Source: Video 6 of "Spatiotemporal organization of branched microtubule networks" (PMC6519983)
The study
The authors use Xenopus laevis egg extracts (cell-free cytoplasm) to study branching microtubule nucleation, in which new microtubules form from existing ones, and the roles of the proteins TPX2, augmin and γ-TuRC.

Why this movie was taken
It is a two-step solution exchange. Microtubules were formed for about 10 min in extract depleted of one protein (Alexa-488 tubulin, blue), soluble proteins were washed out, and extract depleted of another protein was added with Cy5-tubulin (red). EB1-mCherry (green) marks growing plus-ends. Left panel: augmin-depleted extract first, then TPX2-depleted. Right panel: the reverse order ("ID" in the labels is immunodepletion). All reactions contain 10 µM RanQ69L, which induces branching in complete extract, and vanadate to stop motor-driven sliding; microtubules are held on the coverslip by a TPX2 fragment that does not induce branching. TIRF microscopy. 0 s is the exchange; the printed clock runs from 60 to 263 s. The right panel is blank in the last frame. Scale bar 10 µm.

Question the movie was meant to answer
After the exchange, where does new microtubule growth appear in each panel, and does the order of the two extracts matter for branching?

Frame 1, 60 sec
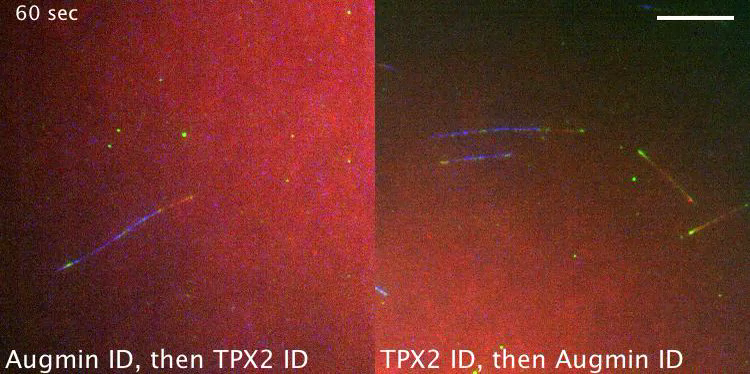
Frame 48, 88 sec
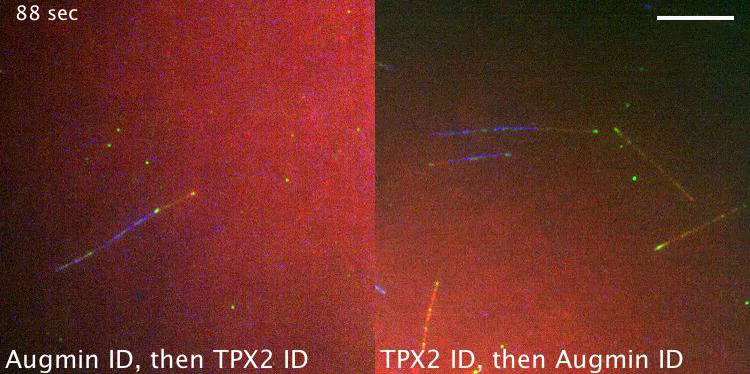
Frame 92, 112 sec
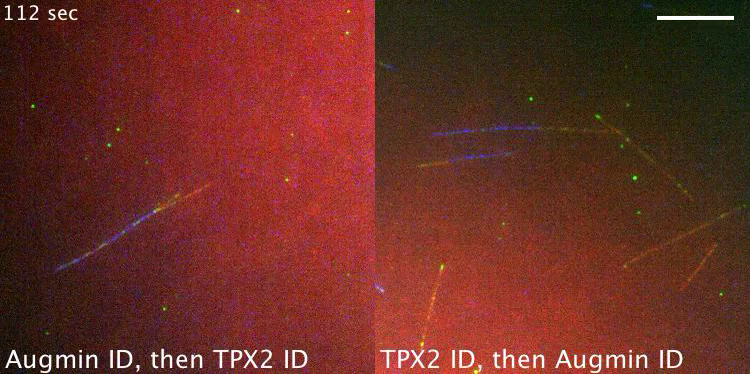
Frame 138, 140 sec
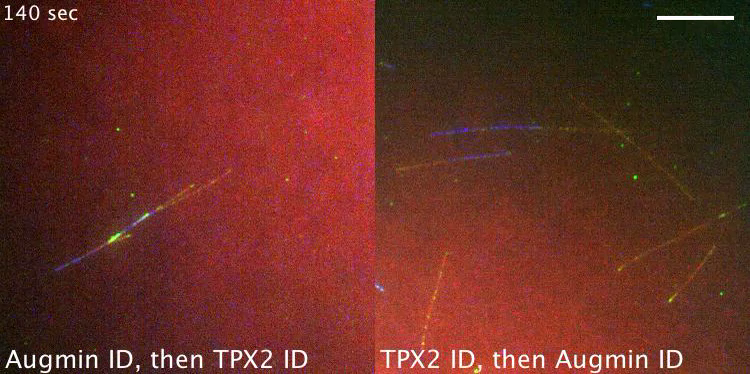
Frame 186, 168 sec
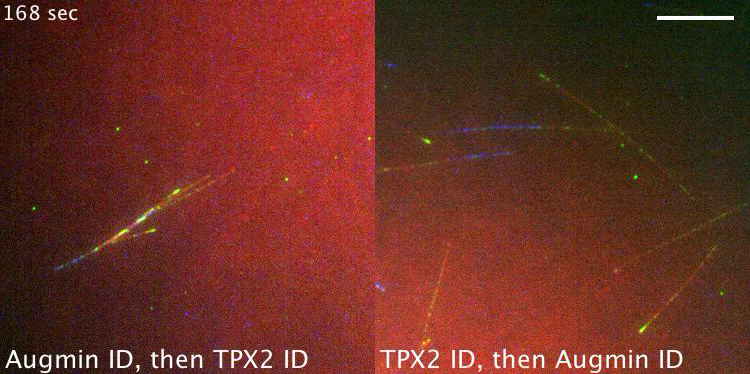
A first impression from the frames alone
Branching capacity is stored on old lattice in only one order of exchange. Seen: the left mother produces several EB1-tipped daughters from pre-exchange lattice, all sharing her polarity. The two main old microtubules on the right elongate but show no clear branch over about 160 s. Inference: a TPX2-dependent mark survives the wash and can be used later by augmin and γ-TuRC, whereas nothing left by augmin-containing extract can be used by later TPX2. The right-hand failure has at least two explanations: augmin needs TPX2 in order to stay bound, or TPX2 supplied second cannot load well onto pre-existing lattice. The second would be a history effect in the lattice itself.

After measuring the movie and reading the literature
Branching works only when TPX2 comes first
In one field per order, an old microtubule made with TPX2 sprouted about eight same-direction branches after a wash and addition of augmin, while two old microtubules made with augmin sprouted none when TPX2 came second, which is the result the source paper already reports from this movie.

Branches grew from old lattice only where TPX2 came first: about eight starts on one left microtubule, none on two right microtubules. The paper reports this from the same fields.

The tests that would settle the cause, labelled TPX2 and augmin across the wash, and complete extract on the right-hand microtubules, cannot be run from these movies.

On the left, 16.7 µm of lattice made before the exchange starts about eight EB1 comets from 60 to 221 s, counted by eye. A track detector found seven of the eight, and nearly all its hits run with the mother. One was already there in the first frame and one began at the old/new boundary. On the right, 23.3 µm elongates and starts no same-polarity comet, against 8-12 expected at the left rate. My first comparison used a narrower corridor on the right; repeated with equal corridors the result held, and the detector saw other comets there. This is one field per order; the paper states six and four repeats.

Some growth on the right went against a simple 'elongation only' reading. A red microtubule grows against the upper mother at about 9 µm/min, 0.3-0.9 µm off its axis and about 3 µm long when first seen. Another crosses the lower mother. A third leaves the base of a new microtubule obliquely; a branch there on new lattice cannot be excluded. I read these as probable de novo nucleation, which the paper mentions.

The first reader's interpretation is partly supported. A TPX2-dependent mark used later by augmin and γ-TuRC is the authors' conclusion. Video 8 fits it, with TPX2 on older lattice first, and so does Video 7, where one TPX2-loaded microtubule short of γ-TuRC does not branch.

Why the reverse fails is inferred. A lattice history effect is unlikely: in PMC6959992, lattice formed without RanQ69L branches when RanQ69L extract is added, and bound TPX2 raises augmin binding while bound augmin leaves TPX2 binding unchanged. Those are different microtubules, so the exact test is missing. The simpler account is that augmin is poorly held without TPX2 and is absent from the second extract. Against it, augmin can recruit γ-TuRC to microtubules alone in the purified system, and its invisibility on early microtubules is weak evidence because recombinant augmin is less active.

The central result is in print and later work answers most of the mechanism, so interest is low.

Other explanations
(a) Later TPX2 cannot load on old lattice (history effect): ~6%. Against: lattice formed without RanQ69L branches when RanQ69L extract comes second, and prior augmin does not lower TPX2 binding (PMC6959992). Those are not the same microtubules: the right-hand ones formed with RanQ69L and augmin. The exact test is missing.
(b) TPX2 loads too slowly for ~160 s: ~6%. Against: 0.4 molecules per µm per s reported, ~60 per µm in 160 s; the 7 min panel shows no dense network.
(c) Residual TPX2 in the TPX2-depleted extract: ~4%. Against: TPX2 band lost, and that extract alone gives unbranched microtubules at 12 min.
(d) γ-TuRC lost with augmin: ~2%. Against: γ-tubulin band kept; new microtubules appear on the right.
(e) Chance or field choice: ~2%. One field each here; 6 and 4 repeats stated.
The coverslip TPX2 fragment (aa 320-631) is common to both orders and stated not to induce branching.

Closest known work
Nearest: PMC6519983 (source, opened), same movie and same claim. Left as new: only the per-length count and the note of three new microtubules on the right, neither a new biological result.
PMC6959992 (opened): same: branching factors bind old lattice, survive a wash, are used later, and daughters keep mother polarity; also both binding orders of TPX2 and augmin. Differs: factors loaded together in nocodazole, or on GMPCPP lattice.
PMC6959270 (opened): TPX2-tubulin condensates on pre-existing microtubules; no order swap in the passages read.
PMC10318467 (opened): augmin needs active Ran to localise in egg extract; no exchange order test in the passages read.
PMC6959987, PMC10323247: abstract openings only.

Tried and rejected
Repeated frames: about five in six are copies, so rates use ~3.5 s steps. Unequal kymograph corridors between panels: found on re-checking and repeated with equal ±12 px; result unchanged. Missed comets on the right: unlikely at the brightness of the two detected there; very faint or out-of-plane branches cannot be excluded. Opposite-direction microtubule as a branch: rejected for polarity and offset. Lower-left oblique microtubule as a branch on old lattice: rejected, its parent is post-exchange and its base lies at the label; a branch on new lattice cannot be excluded. First left kymograph used wrong coordinates, redone.

